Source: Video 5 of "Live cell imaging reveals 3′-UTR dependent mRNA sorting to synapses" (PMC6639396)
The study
The authors use MS2 live-cell imaging in cultured rat hippocampal neurons to follow reporter mRNAs in dendrites, and test how the 3'-UTR of Rgs4 mRNA, neuronal activity and the RNA-binding protein Staufen2 affect their transport and their association with synapses.

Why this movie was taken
It is one of several example movies used to describe how single mRNA granules behave in dendrites. It shows a dendrite of a hippocampal neuron, 14 days in vitro, cotransfected with the MS2+Rgs4 3'-UTR reporter (LacZ, MS2 stem-loops, Rgs4 3'-UTR) and tdMCP-GFP, which binds the stem-loops. No drug treatment is stated. Single panel, one GFP channel, shown in inverted grey: GFP is dark on a light background, and dark spots are tagged reporter mRNA granules. An arrowhead marks the granule of interest. Spinning disk microscope, 63x objective, 36 °C, about 15.3 frames per second; the printed clock runs from 0 to about 30 s. Playback is 2x real time. Scale bar 10 µm. Which end of the dendrite is nearer the cell body is not stated.

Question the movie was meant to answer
Does the marked mRNA granule change position along the dendrite over the recording, and if so, how?

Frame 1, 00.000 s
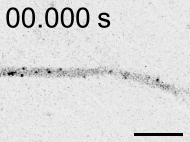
This hippocampal dendrite carries reporter mRNA packaged with RNA-binding proteins into granules, the form in which neurons deliver transcripts for local translation near synapses. Each reporter joins LacZ and MS2 stem-loops to the Rgs4 3'-UTR, the region that recruits proteins such as Staufen2. Many tdMCP-GFP molecules bind the stem-loops of one RNA, so a granule stands out as a compact spot, while the fainter haze filling the shaft is probably mostly unbound tdMCP-GFP.

In other work, kinesin and dynein carry such granules along microtubules in runs of roughly a micrometre per second, broken by long pauses. Dendritic microtubules have mixed polarity, so either motor could drive movement in either direction. Between runs, granules jitter within the cytoplasm or stay anchored. The recording asks which of these the marked granule does over 30 s.

At time zero, about ten granules are spread unevenly along nearly 40 µm of unbranched shaft. They are denser in the straight stretch, where several crowd into one cluster, and sparser past the bend. Some lie at the shaft's edge, possibly near spine bases, though no synaptic marker shows this. A single frame cannot separate moving from docked granules, the cell-body side is unknown, and no arrowhead yet picks out the granule of interest.

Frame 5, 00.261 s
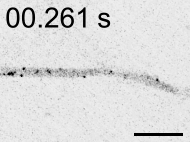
The granules keep their places along the dendrite over this quarter second, so no directed run shows. The test is weak: a motor moving at about 1 µm/s would carry a granule only some 0.26 µm, little more than half the width of one spot, though a much faster or longer run would have been obvious. The edge granules, the crowded cluster and the one past the bend all stay within that margin, as expected of paused or anchored mRNPs, or ones diffusing slowly.

What varies is brightness. The granule on the shaft's lower edge, before the bend, fades and returns without travelling; photon noise or slight movement through the thin focal plane probably explains this better than RNA or coat protein coming and going.

The brightest granule in the mid-straight stretch intermittently resolves into two neighbours about 0.6 µm apart, so the earlier count of about ten is probably too low. They more likely sat side by side already than split.

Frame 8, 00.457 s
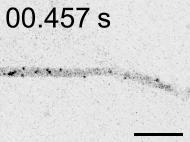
The granules again hold their positions over these 0.2 s, so the dendrite still shows no directed transport. A 1 µm/s run would cover only about 0.2 µm in that time. The lower-edge granule just beyond the crowded cluster shifts by roughly that much toward the bend while fading. It does not continue steadily, so jitter on a loose tether or a noisy spot centre explains it as well as a motor step.

The mid-straight pair now stays resolved, with its spacing near 0.6 µm. This supports two separate mRNPs side by side, held or confined independently, rather than one granule splitting.

Fainter granules come and go in place: one on the upper edge beyond the pair brightens, dims and brightens again, while the one at the bend nearly vanishes and partly returns. Neither shows a path of arrival or departure, and RNA assembly or loss would be unlikely to reverse within 65 ms frames. Dim mRNPs near the detection limit, perhaps shifting slightly in depth, are more plausible.

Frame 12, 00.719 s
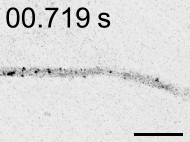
The dendrite's granules stay held in place, and the evidence is getting stronger. No spot shows sustained displacement over this 0.26 s. Taken with the earlier intervals, a steady 1 µm/s run since time zero would now have covered about 0.7 µm, well beyond a spot's width. Most visible mRNPs are therefore probably paused, anchored or confined, although slow drift and later runs remain possible.

The lower-edge granule just beyond the crowded cluster recovers its brightness without advancing further toward the bend. This weakens the idea that its earlier shift was a motor step and favours jitter or a noisy spot centre.

The granule at the bend almost disappears, then returns strongly at the same place, which supports one persistent mRNP near the detection limit. The lower-edge granule before the bend dims in place. The mid-straight partners look slightly closer as the fainter one weakens, but that change is too small to call a merger. No arrowhead has appeared yet.

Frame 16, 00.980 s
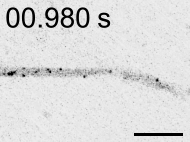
The granules still hold their places, so nearly a second has passed with no sign of a sustained transport run. The lower-edge granule just beyond the crowded cluster moves roughly 0.25 µm toward the bend, almost all of it early in the interval, then stops. A short hop followed by a halt fits a granule rattling within a tether or a cytoplasmic pocket better than steady motor movement.

The mid-straight pair blurs briefly into one spot, then separates again to about 0.6 µm, which weakens any idea of merging and supports two independently held mRNPs.

Brightness changes in opposite directions: the lower-edge granule before the bend strengthens over successive frames, while the one between the cluster and the pair becomes dim and diffuse. Bleaching or a focus shift affecting the whole dendrite alike would not do this, so individual mRNPs probably move slightly in depth, with photon noise added. No arrowhead has appeared.

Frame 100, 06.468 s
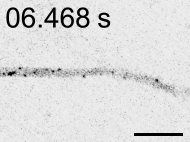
Over these 5.5 s the dendrite's granules rearrange by short, independent steps, while most stay held. The clearest mover is the upper-edge granule beside the crowded cluster: from about 1.9 to 2.9 s it travels 1.2 µm away from the bend, then creeps about 0.4 µm back. An unreversed shift at roughly 1.2 µm/s, a speed measured for running dendritic mRNPs in other work (PMC5783941), fits a short motor-driven run followed by recapture. The lower-edge granule before the bend and the one past it hardly move, so drift of the whole dendrite cannot explain it.

The mid-straight pair comes apart in the same seconds. Its brighter member hops about 0.3 µm toward the bend near 2.5 s, rests for about 2 s, then steps forward and back, ending some 0.6 µm nearer the bend. Its fainter partner slips the other way, leaving them about 1.2 µm apart. The brighter spot loses roughly a fifth of its signal as they separate, which confirms two mRNPs. Such small two-way steps fit confined diffusion with changing tethers as well as motor steps.

The next upper-edge granule has shifted about 0.3 µm away from the bend. No arrowhead has appeared.

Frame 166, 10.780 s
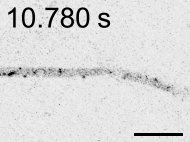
The brighter mRNP of the mid-straight pair makes its first directed run and then reverses. It leaves its site at about 6.4 s, travels some 2.5 µm toward the bend at 1.2 µm/s and passes the upper-edge granule near 7.8 s. At about 8.6 s it turns and comes back roughly 0.9 µm at a similar speed, stopping beside that granule by 9.4 s. Steady runs both ways point to motors rather than free diffusion; in vitro, opposing kinesin and dynein on one cargo suffice for such reversals (PMC10662051). The two granules then sit about 0.5 µm apart across the shaft with only slight jitter, so they have met without visibly fusing.

A second mRNP runs on the far side of the bend. From about 8.4 s it moves back toward the bend at close to 2.7 µm/s, covering about 6 µm. It overlaps the bright granule past the bend at about 9.7 s and continues without stopping, while that granule stays.

The lower-edge granules beside the cluster and before the bend keep their places within about 0.1 µm, which rules out whole-dendrite drift. A faint spot left behind, about 2 µm from the stopped mRNP, may be its former partner. No arrowhead marks any granule yet.

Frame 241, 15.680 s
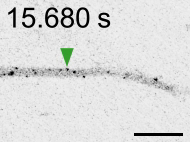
Two mRNPs run toward each other and cross. The bright mRNP stays beside the upper-edge granule until about 13.0 s, then travels almost 5 µm toward the bend at about 2.5 µm/s. The granule now marked by the arrowhead becomes visible at about 13.5 s between the lower-edge granule and the bend, and runs the opposite way, away from the bend. By 15.7 s it has covered about 6 µm without turning back, at close to 3 µm/s. Such persistence points to motor transport, near the fast end for microtubule motors. Dendrites carry microtubules of both orientations (PMC5746200), so kinesin and dynein both remain possible.

They meet at about 14.75 s and briefly form one elongated spot. The marked mRNP passes along the upper side and goes on. The bright one reverses at about 15.0 s and follows it for roughly 1.5 µm at about 2.1 µm/s, staying 1–1.4 µm behind. The reversal so soon after contact might reflect a shared track, a collision or a carrier picked up in passing, but one event could be coincidence.

The upper-edge granule ahead and the lower-edge granule hold their places, so the dendrite itself is not shifting.

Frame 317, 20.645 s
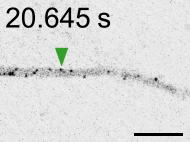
The marked mRNP completes its run away from the bend, pauses, then reverses, so its transport is bidirectional. It passes the upper-edge granule at about 16.1 s without stopping and travels another 6 µm or so at roughly 3 µm/s, making the whole outward run nearly 13 µm in about 4.2 s. From 17.7 to 18.5 s it stays at the upper edge beside the next granule before the cluster. It then leaves toward the bend and covers 5–5.5 µm at about 2.5 µm/s, slightly slower than outbound. A halt of about 0.7 s before the turn fits opposing motors in a brief tug-of-war, as seen in vitro (PMC10662051); a switch between microtubules of opposite polarity could also reverse it.

On the way back it overlaps a faint, stationary spot and moves on. By about 20.3 s it reaches the upper-edge granule it had passed before and slows, and the two can no longer be cleanly resolved.

The bright mRNP finishes its backward shift by 16.2 s, drifts about another 1 µm away from the bend, then steps 0.9 µm toward it at about 1.2 µm/s from 19.9 s, probably another short run. Lower-edge granules stay fixed, so the dendrite has not shifted.

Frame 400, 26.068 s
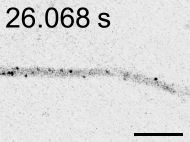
The marked mRNP moves on and then reverses a second time. It separates from the upper-edge granule, passes the bright mRNP at about 21.2–21.6 s, and continues toward the bend at about 2.6 µm/s. By 23.15 s it has covered some 7 µm, reaching roughly where it was first seen. Both neighbours stay behind, so these meetings were passages rather than lasting docking or fusion. Although it dims after passing the bright mRNP, a faint trace continues with the arrowhead and sharpens before the turn.

At about 23.2 s it turns, steps back about 0.7 µm and lingers for roughly 0.4 s. It then runs away from the bend again, covering some 3 µm more by 24.8 s at about 2 µm/s. A second reversal at nearly the same place where the track first appeared could mean a microtubule end or an obstacle there, but this is a guess.

From 24.8 s it stops some 1.6 µm short of the bright mRNP, on the bend side, as a weak, flickering spot. The arrowhead disappears after about 25.5 s, yet a faint spot persists near the site, so confinement slightly out of focus fits better than RNA loss. The lower-edge granules remain anchored, ruling out whole-dendrite drift.

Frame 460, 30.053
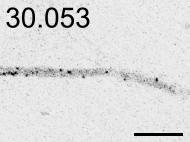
The marked mRNP probably ends the recording by joining the bright granule it had passed. A faint spot lingers 1.2–1.4 µm on the bend side of that granule until about 27 s, then closes the gap as a weak trace by about 27.4 s. Immediately afterwards the bright granule carries about half as much signal again, becomes slightly elongated, and settles about 0.3 µm farther from the bend. The granules at the upper and lower edges and past the bend do not brighten comparably, so focus or illumination cannot explain the gain. A second mRNP lying unresolved beside the first fits best; true fusion is not shown, and identity is probable rather than certain because the arrowhead is gone.

The granules at the bend and lower edge remain within about 0.2–0.3 µm of their sites and flicker without travelling. No directed run shows in the last second.

The marked granule did change position: it ran away from the bend at close to 3 µm/s, back at about 2.6 µm/s, then away again before stopping. Bidirectional motor transport is therefore the likeliest mechanism, while most neighbours stayed anchored or confined. The movie does not show whether either direction leads toward the cell body or a synapse.

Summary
Neurons package mRNA with RNA-binding proteins into granules that motors can carry and the cytoplasm can hold. Here, tdMCP-GFP shows that most reporter granules in one dendrite stay held, while a few make fast runs and reverse.

Through 0.98 s they only jitter and flicker. By 6.5 s a few have made short steps, including a 1.2 µm shift of the upper-edge granule near the cluster. At 6.4–9.4 s the bright mid-straight mRNP runs 2.5 µm toward the bend and partly returns, while another mRNP past the bend runs about 7 µm toward it by 11.1 s. From 13.0 s the bright mRNP runs toward the bend again and meets the marked mRNP coming the other way at about 14.75 s. The marked one passes; the bright one reverses and follows briefly. The marked mRNP pauses at 17.7–18.5 s, returns toward the bend until 23.2 s, turns back again and stops at about 24.8 s. At about 27.4 s a faint spot, probably the marked mRNP, reaches the bright granule.

The lower-edge granule before the bend stays within about 0.2 µm throughout, so the dendrite did not drift. Kinesin and dynein on mixed-polarity microtubules probably explain both directions, but neither motors nor microtubules were labelled.

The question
Yes, the marked granule changes position, by directed movement with two reversals. It covers nearly 13 µm away from the bend at close to 3 µm/s (13.5–17.7 s), holds for about 0.7 s, returns nearly 13 µm at about 2.6 µm/s (18.5–23.2 s), then goes about 3.8 µm away again in 1.6 s before stopping. Such long, straight legs favour active transport over diffusion, at two to three times the mean run speed of about 1.25 µm/s measured for β-actin mRNPs (PMC5783941).

The movie answers clearly that the granule moves in both directions, almost without interruption. It leaves open which motors act. Identity during overlaps and the dimmest stretches rests partly on the arrowhead, and the final joining is probable only. In companion movies with stated directions, outward travel runs the way this dendrite's bend lies; if the layout is shared, the first run was toward the cell body, but this is a guess. Without comparison conditions, this movie cannot attribute the behaviour to the Rgs4 3'-UTR, Staufen2 or activity.

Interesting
First, the bright mRNP reversed about 0.3 s after the marked one crossed it, then followed 1–1.4 µm behind. They may share a track or a moving organelle; in other work, RNA granules ride on lysosomes (PMC6890474). I am confident of the crossing and reversal, not the cause. Two-colour imaging with microtubule, lysosome or endosome markers, and many crossings, would test whether contact matters.

Second, the marked mRNP passed several stationary granules, yet at the end a faint spot joined the bright one, whose signal rose by about half and stayed high while other granules did not brighten comparably. Granules may usually pass and sometimes stay together. Confidence is high for passing and moderate for joining; differently tagged reporters would show whether they mix or exchange RNA.

Third, seemingly held granules relocate in small steps. The spot at the bend ranges over about 1.2 µm, while next to the cluster the lower-edge spot ends about 0.9 µm nearer the bend and an upper-edge spot about 1.3 µm farther away, mostly in two brief shifts. Weak tethers or short motor runs could do this. Confidence is moderate, since the spots can be followed but are dim. Microtubule, actin or motor perturbation, plus a synaptic marker, would help distinguish these.

